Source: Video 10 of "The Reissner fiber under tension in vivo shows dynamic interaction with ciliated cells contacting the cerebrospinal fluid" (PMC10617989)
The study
The authors image living 3-day-old zebrafish larvae to study the Reissner fiber, a thin acellular thread in the fluid-filled central canal of the spinal cord, its mechanical properties, and its relation to the ciliated cells that line the canal. Some experiments cut the fiber with a laser; the caption mentions no cut for this movie.

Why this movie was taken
To view the fiber and the cilia together in the living canal. The larva is double transgenic, Tg(sspo:sspo-GFP;β-actin:Arl13b-GFP): GFP tags both the fiber (SCO-spondin) and many cilia (Arl13b), so both share one channel. The display looks inverted (dark = GFP). Spinning disk confocal, single sagittal plane, 40x objective; larvae were paralysed according to the methods. Single panel, rostral left, dorsal top. Acquired at 40 Hz for 25 s and replayed in real time; the file holds fewer distinct frames than that rate would give. Scale bar 5 µm. A star, present in the last frame but not the first, marks an example cilium chosen by the authors.

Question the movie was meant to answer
How do the cilia in the canal behave over time, and how, if at all, does this relate to the fiber?

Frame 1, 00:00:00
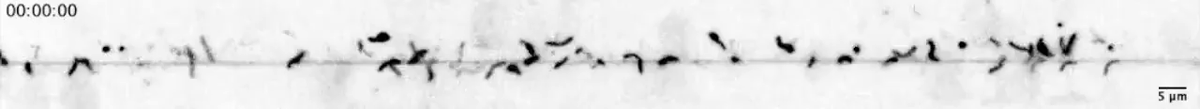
The central canal is a fluid-filled tube lined by ciliated cells, with the Reissner fiber suspended in its lumen. From other work, the fiber is mainly aggregated SCO-spondin, secreted by the subcommissural organ and floor plate and extending caudally under tension. Motile cilia on the ependymal cells stir the cerebrospinal fluid, while CSF-contacting neurons, which sense spinal bending, also send cilia into the lumen. The movie asks whether these cilia beat freely beside the fiber or touch it, and whether contact alters either partner.

Here the fiber runs as one thin, nearly straight, unbroken thread along the rostrocaudal axis, as expected if it is intact and under tension. Cilia a few micrometres long crowd its length unevenly. Many lie dorsal to it, others meet or cross its line, and a few project ventrally. Their bends and orientations vary, and the enlarged cilium is kinked, lying dorsal to the fiber with a clear gap of roughly a micrometre. Those curved shapes could be beat phases or resting bends; one frame cannot separate them. Because both structures carry GFP in one optical section, overlap suggests contact but does not prove it; a cilium moving together with the fiber would be better evidence.

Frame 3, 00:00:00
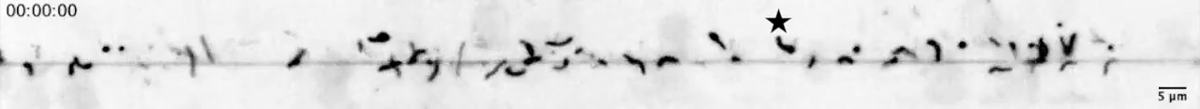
Some of the canal's cilia are moving and others hold their shape, all within less than a tenth of a second. In the rostral group, an arched cilium has inverted into a trough that lies along the fiber's line. In the mid-canal cluster several have re-bent, and caudal to the starred cilium one has changed from a sinuous shape to a hook. The dense caudal group is also rearranged. Such fast changes in cilia that stay attached at one place fit active, dynein-driven beating, so at least some of the earlier bends were beat phases.

The starred cilium keeps its kink and its gap from the fiber. It could be still, or a beating cilium caught twice at a similar phase; two frames cannot tell these apart or give a beat frequency.

The fiber stays straight and unbroken, with no clear deflection where cilia cross it. Tension probably limits how far individual cilia can bend it, though brief contacts or smaller movements could be missed.

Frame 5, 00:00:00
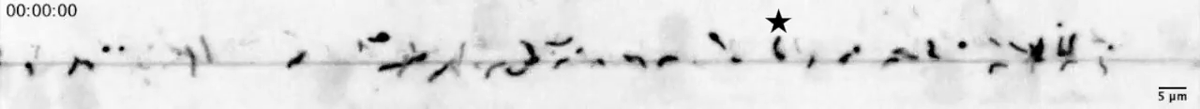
The starred cilium is beating. Its dorsal end holds its place while the ventral part moves rostrally and toward the fiber, turning the kink into a smooth C. That fits a cilium anchored dorsally and bent along its length by dynein-driven sliding of its microtubules, rather than one drifting in the fluid, although the cell body is unlabelled and the anchor is inferred. Its unchanged look a moment before could have been the same phase caught twice or a short pause at the caudal extreme.

The displacement closes most of the gap of about a micrometre, bringing the free end to the fiber's edge. It may touch, but one optical section cannot prove it. The fiber shows no clear bend there, so any contact is probably weak against its tension.

Elsewhere, cilia in the mid-canal cluster and the dense caudal group have also changed shape, while several others hold theirs. The canal thus appears to mix active cilia with still or slower ones.

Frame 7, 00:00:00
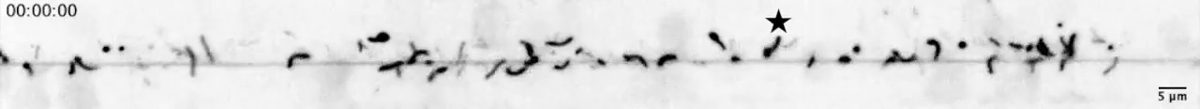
The starred cilium continues its beat and its free end moves away from the fiber's edge. The dorsal end again stays put while the distal part sweeps rostrally and slightly dorsally, so the C facing caudally becomes a fairly straight shaft with a broad, dense end. A travelling bend reaching the tip would produce this, although the thick end could also be a tip curled out of the plane or smeared by motion during the exposure.

A small gap separates the tip from the fiber again, and the fiber keeps its line with no visible tug. If they touched, the contact was therefore probably brief and not adhesive.

A fainter neighbour just caudal, probably a cilium partly out of focus, goes from near-upright to a shallow arc, so adjacent cilia appear to beat too. Farther away, a rostral cilium arches and one caudal to the star re-hooks, while others hold still. Two samples cannot show whether these beats are synchronised.

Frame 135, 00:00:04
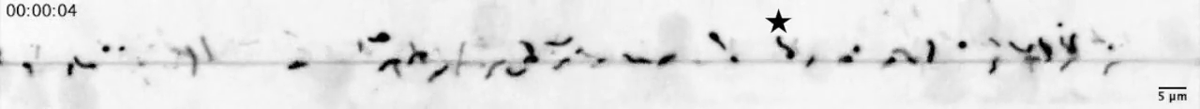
About four seconds on, the starred cilium is still beating around the same dorsal anchor. Its free end is caught in turn caudally, near the fiber in an upright C, rostrally and caudally again, now with the shaft in an S. Opposite bends along one shaft fit a dynein-driven wave travelling along it. The dense end persists through different phases, so motion smear alone is unlikely; a true distal swelling or a tip curled in depth remains possible. These postures are about 0.07 s apart and nearly the whole arc can be crossed between two of them, so they cannot give the beat frequency. In the central canal of 30 h embryos, cilia beat at about 13 to 45 Hz (PMC6989091).

The faint neighbour also swings, without a fixed relation to the starred cilium that these frames could show. Farther caudally, the hooked cilium changes in every frame, from nearly straight to a deep C to a short hook and back, so it is beating actively too.

The fiber remains straight and unbroken, with no visible tug or accumulated displacement. Repeated close passes therefore leave no lasting deformation, consistent with tension and weak or fleeting contact.

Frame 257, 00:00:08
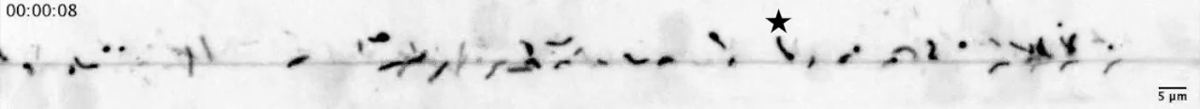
The starred cilium keeps beating after about eight seconds, with its dorsal anchor and caudal reach little changed, so its motor activity appears sustained. From a near-upright posture its free end shifts caudally. The dense tip overlaps the fiber's line while the shaft is upright and then lifts slightly, leaving a gentle curve in place of the earlier S. This strengthens the case for repeated brief contact, although overlap in one channel still cannot prove it. The dense end stays attached through each posture, favouring a real swelling or persistent tip curl.

The faint neighbour also keeps swinging, and the hooked cilium farther caudally straightens, tilts and re-curls. Other cilia reorient slowly: just rostral to the star, a short cilium that lay almost level on the fiber's line at the start now crosses that line steeply and holds nearly the same tilt through successive frames. It may be pushed by flow, resting against the fiber, or turning in depth. The canal thus holds fast-beating, slowly turning and still cilia.

The fiber keeps its straight course beside both the fast and the slow cilia, so any force from them is probably small against its tension.

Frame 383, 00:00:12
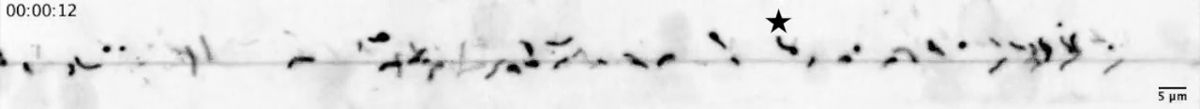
The canal's cilia are still beating at about twelve seconds, with no sign of slowing or spreading to the quieter ones. The starred cilium is caught caudally, then rostrally, then twice caudally around its dorsal anchor, ending with its shaft bent nearly parallel to the fiber. Its tip is clear of the fiber in all four postures, but these are near the extremes of its arc and the upright phase, when the tip comes closest, is not among them. They do show that the tip is free of the fiber for part of each sweep, so the beating does not depend on continuous attachment.

Its dense end persists at both extremes, where the tip should move slowest, which weakens motion smear and fits locally concentrated Arl13b-GFP or a curled tip. A still cilium just rostral also has a dense end, but that end points dorsally, away from the fiber, so it may be a base and not a comparable tip.

The hooked caudal cilium and several in the rostral and mid-canal groups keep re-bending. Others have held their shapes throughout; these may be immotile, or moving out of the plane. The fiber shows no visible deflection or lasting displacement, so tension probably still dominates any force from these cilia.

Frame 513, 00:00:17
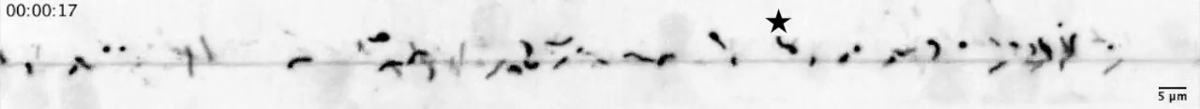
After about 17 seconds the starred cilium's beat persists with much the same postures. It returns to the same caudal S as at twelve seconds, pivoting on the same dorsal anchor, so its dynein motors keep producing a stable pattern. Its tip moves about 4 µm rostrally between samples about 0.07 s apart. Because most of the arc can be crossed in that time, whole beats could pass unseen and no beat frequency can be read from these frames.

With the shaft upright the dense end dips to the fiber's edge, then lifts clear caudally. The fiber shows no visible tug or change in course.

A slower cilium changes here. Just caudal to the star, a short one had crossed the fiber's line at a steady oblique tilt since the start; over about one second it has steepened to nearly perpendicular. Its movement from frame to frame is small, unlike the fast beating beside it. A flow-driven lean, slow bending or a turn in depth could explain this, and it may touch the fiber, which stays straight.

Farther caudally, the arched and hooked cilia repeat similar postures while the starred cilium is at opposite extremes, so there is no sign of synchrony. The thick-ended cilium rostral to the star and several dorsal ones stay still, so vigorous beating nearby does not recruit them.

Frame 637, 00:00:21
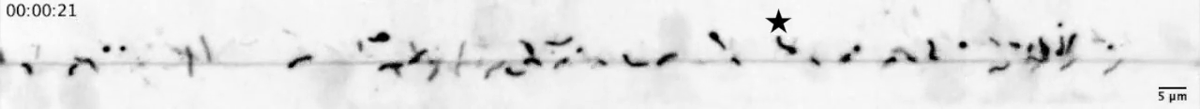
At about 21 seconds the starred cilium is still beating around the same dorsal anchor, returning to much the same caudal bend as at 17 seconds, so its motor output shows no sign of running down. It is caught first as a C with the free end caudal to the bend, then straighter and more rostral, then upright, then caudal. A bend travelling toward the tip would give that order, though beats could be missed between frames.

The dense tip comes to the fiber's edge in the C and straight postures, overlaps its line when the shaft is upright, then lifts clear caudally. The fiber remains straight, so any contact is probably weak and fleeting.

Just caudally, the short cilium crossing the fiber's line has turned past perpendicular to lean the opposite way. Its ventral end has moved caudally while the dorsal end shifts less, a reorientation spread over about four seconds. The fiber's course does not follow it, so if they touch, the cilium turns without dragging the fiber.

Far rostrally and in mid-canal, two cilia regain matching shapes after about 0.13 seconds, while the starred cilium does not, which suggests different beat frequencies rather than just different phases. The quiet cilia, including the thick-ended one just rostral to the star, remain still.

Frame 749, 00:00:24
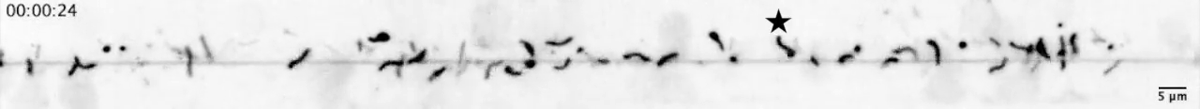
The starred cilium is still beating at the end of the movie, with the same dorsal anchor and a similar caudal bend as at 21 seconds, so its dynein-driven activity is sustained over nearly 25 seconds. Its sweep stays about 4 µm wide. The dense tip lies caudal to the line of the shaft in one posture and rostral to it in another, as a bend travelling toward the tip could produce, but frames this far apart do not show the path between.

The tip reaches the fiber's edge when the shaft is most upright and lifts away at the extremes. The close approach may therefore simply reflect cilium length and anchor position, without any attraction to the fiber.

The short cilium crossing the fiber's line just caudal to the star has not settled. Since 21 seconds it has swung back to its first tilt within about half a second, then wavered to and fro, ending tilted the new way. The fiber holds its line beside it and where the starred tip overlaps it, so neither leaves a visible deflection.

The hooked caudal cilium, one far rostrally and a mid-canal cilium lying close along the fiber keep re-bending; the mid-canal one goes from an arch to a trough and back within about 0.13 seconds. The thick-ended neighbour stays still.

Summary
The central canal holds the Reissner fiber under probable tension while cilia from the surrounding cells bend in the fluid beside it. From the first second, some cilia re-bend between frames about 0.07 s apart, others turn slowly and others hold their shape; this mixture lasts to 24 s. The starred cilium pivots on a fixed dorsal anchor and sweeps its free end rostrally and caudally over about 4 to 5 µm, without rundown. Its curvature fits dynein-driven bends. Its beat frequency cannot be read, because most of the arc can be crossed between frames; in 30 h embryos, canal cilia beat at about 13 to 45 Hz (PMC6989091). Its tip lies at the fiber's edge in about half of all frames, nearly always when the shaft is upright, and is clear at the extremes. Active neighbours show different apparent rhythms, so they are not one synchronised array. The fiber stays continuous and nearly straight. It wanders by only about 0.06 to 0.07 µm, in step over tens of micrometres, more than still labelled spots do (0.02 to 0.03 µm). On average its position differs by less than 0.02 µm whether the starred tip is near or away.

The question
Many cilia beat persistently, alongside others that look still. The movie answers clearly that beating is sustained (frames at 0, 4, 8, 12, 17, 21 and 24 s). It answers the relation to the fiber only partly. The starred tip repeatedly meets the fiber's line and lifts away, and other cilia cross or lie along that line, so transient contact is likely. Contact is not proven, because both structures carry GFP in one optical section and no tug follows the beat. This movie cannot show whether the fiber alters beating. In the same study's movie of another larva, cilia go on re-bending after the fiber is cut and gone, and in embryos lacking the fiber cilia beat much as in controls (PMC6089837). The fiber is therefore not needed for beating itself, although it could still shape posture or stroke.

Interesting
1. A short cilium crossing the fiber's line just caudal to the star keeps a tilt of about 50 to 60° to the fiber for 15 s, then turns past perpendicular to about 140° by 20 s. It flips back near 22 s and wavers to the end. The reorientation is sure; its cause is not. It could be flow, slow motor activity, a turn in depth, or release from the fiber. Two-colour volumetric imaging and a cell-type label would test whether this is a passive cilium, perhaps of a CSF-contacting neuron, resting on the fiber.

2. The beating starred cilium has a dense end in all its postures. This could be an Arl13b-rich swelling, an overexpression effect, bound SCO-spondin or a curled tip. Sure of the density, unsure of its cause. A still neighbour also has one, but on its dorsal end, so it may be a base. Separate colours, endogenous tagging and electron microscopy would distinguish these.

3. The fiber's small, shared wandering is not tied to the starred beat. It is in step between nearby stretches and fades to none between the far ends of the view. Flow, many cilia acting together, or body motion could drive it. Moderately sure, since it is well below a pixel. Imaging cilia-motility mutants and fixed larvae at higher magnification would separate these sources.

